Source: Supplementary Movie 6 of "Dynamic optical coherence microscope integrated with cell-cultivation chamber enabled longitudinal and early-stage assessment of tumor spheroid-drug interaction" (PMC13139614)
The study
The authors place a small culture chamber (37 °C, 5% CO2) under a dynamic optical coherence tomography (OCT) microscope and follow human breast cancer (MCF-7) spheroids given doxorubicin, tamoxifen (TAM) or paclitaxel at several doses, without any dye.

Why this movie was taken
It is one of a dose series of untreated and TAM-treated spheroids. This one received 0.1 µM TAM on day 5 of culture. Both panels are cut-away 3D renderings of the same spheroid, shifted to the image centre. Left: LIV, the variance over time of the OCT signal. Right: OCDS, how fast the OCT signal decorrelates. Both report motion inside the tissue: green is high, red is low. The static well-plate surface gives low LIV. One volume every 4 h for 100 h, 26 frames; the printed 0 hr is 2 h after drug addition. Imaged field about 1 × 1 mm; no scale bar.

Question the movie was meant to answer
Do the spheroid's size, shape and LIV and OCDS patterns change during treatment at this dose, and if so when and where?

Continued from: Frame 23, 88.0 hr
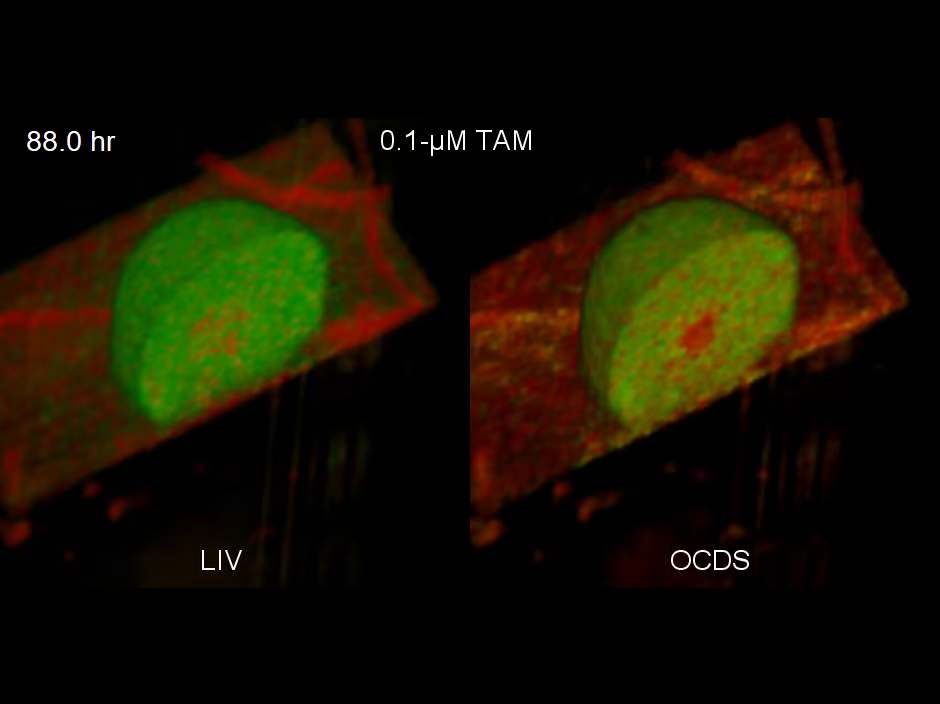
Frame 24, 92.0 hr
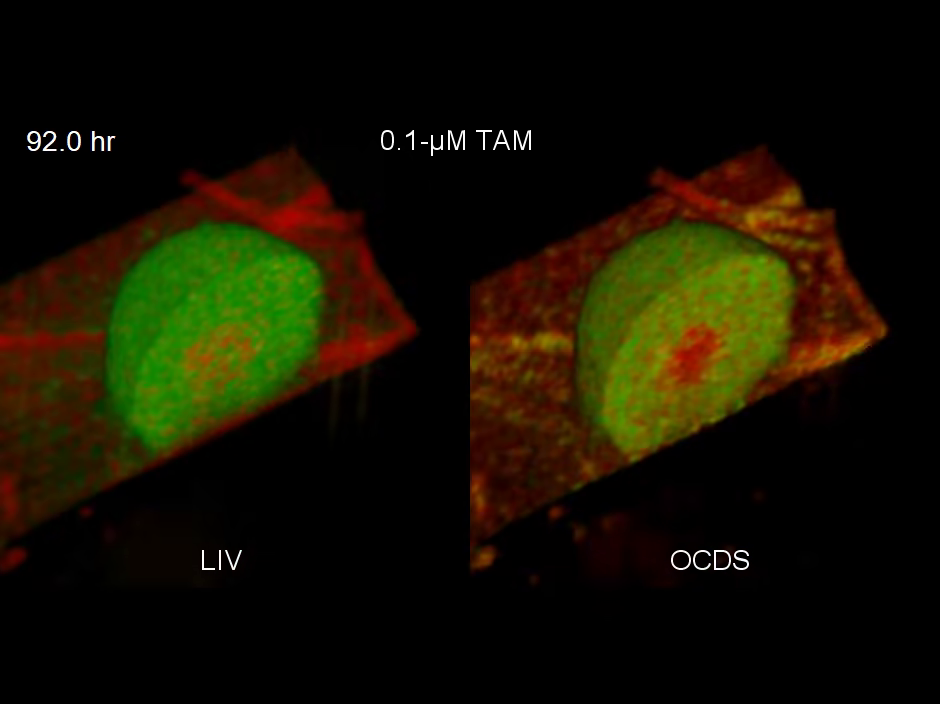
The slow-moving core expands outward into tissue that was still active four hours earlier, while the outer shell keeps its motion 94 hours after tamoxifen was added. The compact low-OCDS centre becomes roughly 40% wider, with a ragged edge where slow patches mix with faster ones. The broader low-LIV zone over it also fills in slightly, but high LIV still threads through. The cells at the boundary therefore seem to be slowing in small groups, probably as their oxygen, glucose and ATP run down.

The outline is essentially unchanged, so more cells seem to have slowed without the spheroid getting larger; falling nutrients or acidifying medium could contribute. The plate's OCDS rises while the core's falls, so a uniform signal change does not explain it. However, the view has shifted, and a cut closer to the core's middle could exaggerate the expansion.

The untreated spheroid's core enlarges in the same four hours. A condition shared by both, such as ageing medium or a common change in the scan, therefore explains the timing better than tamoxifen does, and no slow zone enters from the drug-exposed edge.

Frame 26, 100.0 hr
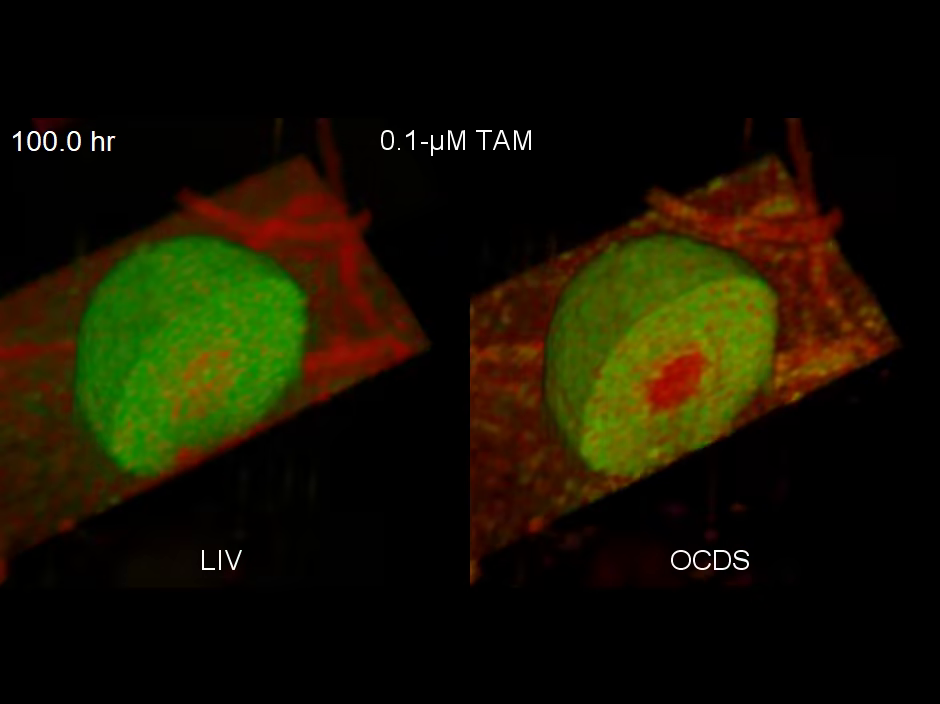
The slow-moving core mainly fills in, widening only modestly, by 102 hours after tamoxifen was added, inside a shell that stays active. Its ragged low-OCDS patches merge by 96 hours and form a nearly uniform, sharper-edged centre by 100, about 10–15% wider than at 92. The larger core persists, so the expansion at 92 hours was probably not just a cut effect. Remaining faster cells inside it have probably slowed as oxygen and ATP ran short, while the boundary may mark where supply still meets demand.

LIV does not deepen in step: its low spots stay patchy and loosely spread around the core. Fluctuations there have become slow without vanishing, which fits quiescent or dying cells, or drifting debris.

The outline looks about 4–7% larger, but the view has tilted again, so growth over these hours is uncertain. Over the movie, the response is a late central slowdown without fragmentation or edge loss. The untreated spheroid ends almost the same size with a similar core, so neither the growth nor the core needs tamoxifen, although one spheroid per dose cannot exclude a small effect.

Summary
MCF-7 spheroids depend on diffusion for oxygen and nutrients, while ATP-driven transport and cytoskeletal remodelling produce much of the motion that LIV and OCDS detect. Tamoxifen competes with estrogen for its receptor, but in an earlier MCF-7 spheroid study 0.1 µM acted like no drug, possibly because no estrogen was supplied [PMC10858208]. Through about 52 hours the spheroid stays cohesive and active to its centre. A small low-LIV cluster at its tapered end comes and goes from 28 hours and is gone by 84. The outline becomes roughly 35–40% wider between 24 and 100 hours. If growth were equal in all directions, volume would double about every 50–60 hours, though tilted views make this rough. By 68 hours the centre begins to quieten. A compact low-OCDS core is present by 72 hours, expands at 92 and is sharply defined by 100, inside an active shell. The untreated spheroid grows as much and forms a similar core, so limited supply, not tamoxifen, is the likely cause. The movie itself measures neither oxygen nor viability.

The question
Yes, the spheroid changes. It enlarges through treatment, although the widening before 8 hours is too fast for growth alone. It becomes rounder but stays smooth and does not fragment. LIV and OCDS are high throughout at 0, 24 and 48 hours. Central loss begins by 68 hours, and the OCDS core is clear at 84 and strongest at 100, whereas LIV falls only patchily over the same region. The series' other movies show what belongs to the dose. The untreated spheroid widens by the same 35–40% and its core appears at 72 hours, slightly smaller. At 1 and 10 µM the spheroids widen only about 20–25% and show no core by 100 hours. At 0.1 µM I therefore see no clear drug effect; a core a few hours earlier and a little larger is within what one spheroid per dose could give by chance. Exact growth is uncertain because cut and tilt shift and there is no scale bar.

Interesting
First, the core loses OCDS much more than LIV (84–100 hours). Earlier untreated and low-dose MCF-7 spheroids also had clearer core edges in OCDS than in LIV, and their low-signal centres matched dead cells [PMC10858208]. The core is thus probably dying, but the order is open: I am confident of the mismatch, not its cause. Live/dead staining and cleaved-caspase-3 sections at 68, 84 and 100 hours, matched to the OCT volume, would show whether motion slows before death.

Second, the core may depend on size. It appears here and in the untreated spheroid at nearly the same apparent diameter, and both cores expand between 88 and 92 hours, while the smaller 1 and 10 µM spheroids hardly reach that size and stay coreless. I am moderately confident that this marks a supply threshold, though the drug could also lower demand. Pimonidazole and EdU labelling could test whether the edge matches hypoxia or arrest. Raising oxygen or glucose should delay the core, and untreated spheroids seeded small should lack it.

Third, the tapered-end cluster combined low LIV with nearby high OCDS, then disappeared. I see no such cluster in the untreated spheroid. It could be a few cells making weak, quick movements, or just weak scattering. My confidence in a biological cause is low. Checking raw OCT intensity and repeating scans with registered cuts and a nuclear label would test it.

